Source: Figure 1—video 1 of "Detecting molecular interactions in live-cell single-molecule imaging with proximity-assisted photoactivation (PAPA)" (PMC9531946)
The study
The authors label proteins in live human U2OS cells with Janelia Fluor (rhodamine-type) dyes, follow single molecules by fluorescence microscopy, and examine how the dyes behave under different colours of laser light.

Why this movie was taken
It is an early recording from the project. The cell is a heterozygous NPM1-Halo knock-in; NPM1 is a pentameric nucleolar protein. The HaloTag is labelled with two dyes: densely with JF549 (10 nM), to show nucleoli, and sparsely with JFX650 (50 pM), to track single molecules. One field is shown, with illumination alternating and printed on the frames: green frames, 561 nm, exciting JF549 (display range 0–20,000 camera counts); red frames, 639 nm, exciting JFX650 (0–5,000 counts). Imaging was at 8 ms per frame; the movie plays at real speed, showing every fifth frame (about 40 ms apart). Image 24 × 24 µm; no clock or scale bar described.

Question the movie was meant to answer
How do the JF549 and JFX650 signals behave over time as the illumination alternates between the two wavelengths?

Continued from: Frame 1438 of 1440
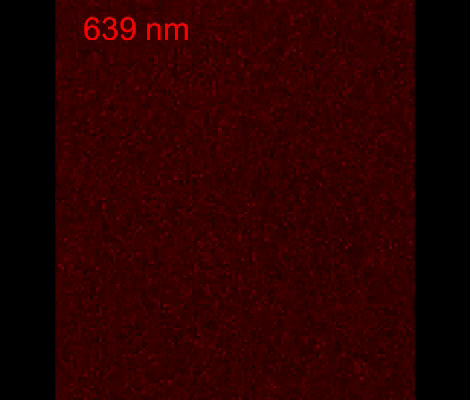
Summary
NPM1 is concentrated in nucleoli and sparser in the nucleoplasm. From other work, its pentamers make many weak contacts with RNA and proteins there [PMC4786410]. Over about 58 s (frame count at 40 ms), the six JF549-labelled nucleoli stayed in place, so the signal changes mainly report dyes rather than loss of NPM1. Ten regular 561 nm periods of about 1 s were each followed by about 4.8 s of 639 nm.

JFX650 first saturated the nucleus, then broke up into nucleolar patches and spots by about 3 s. Nine times, from 6.7 s to 52.8 s, emitters returned after 561 nm light, then mostly vanished within 0.5–2 s, though some lasted longer. The returning groups shrank from dozens to about four. JF549 dimmed by about a tenth in each 561 nm period and hardly at all under 639 nm, losing about two-thirds of its nucleoplasmic signal in all. The returning JFX650 signal fell more than tenfold, so JFX650 bleaching probably dominates its decline. From about 54.3 s to the end, no clear JFX650 emitter appeared.

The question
The movie answers the descriptive question clearly. JF549 dims stepwise, during its own excitation, but keeps its nucleolar pattern. JFX650 goes dark under 639 nm and partly recovers after each 561 nm period (frames 169, 313, 457, 601, 745, 889, 1033, 1177 and 1321, each the first sample after the switch). Frame 937 is empty about 2 s after a return, and frame 1438 ends dark.

Isolated emitters also appear under 639 nm alone. The mechanism is answered only partly by this cell: 561 nm-driven reactivation fits best, but there is no JF549-free cell, nor a dark pause replacing 561 nm. Another movie from the same study points to help from nearby JF549. There, JF549 and JFX650 sit on separate proteins, and the return after a 561 nm pulse, relative to 405 nm, rises about sevenfold once rapamycin brings the proteins together; without it the 561 nm return is small. Later work describes the same proximity-dependent reactivation [PMC11723585].

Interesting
1. Returning JFX650 signal is about two to three times stronger over nucleoli than in nucleoplasm in the larger returns. If JF549 must sit nearby, co-labelled NPM1 pentamers could be reactivated selectively, reporting molecular proximity. In this cell that is unproven, since dense JF549 and NPM1 coincide. Testing JFX650 alone, varied JF549 doses, and JF549 on an unrelated nuclear protein would help.

2. Some NPM1 molecules are held in place. One near the largest nucleolus was followed for about 3.2 s (frames 601–682) and one near the nuclear edge for about 2.3 s (643–700). Others stayed within about 1 µm inside nucleoli for 1–1.3 s (1177–1201 and 1201–1234), and one probably left a small nucleolus (1321–1354). This could be transient binding or confinement. I am fairly confident of the linking, less so of the cause. Tracking every 8 ms frame, and comparing NPM1 binding mutants, would test it.

3. Solitary emitters appear without 561 nm light. Probable single molecules cross the nucleoplasm (frames 958–985 and 1096–1126), and another appears inside a nucleolus about 1 s after a switch (1201). This could be spontaneous dye recovery or NPM1 entering focus. The events are clear, but their cause is not. Fixed cells would remove diffusion, and varied 639 nm power would test photochemistry.

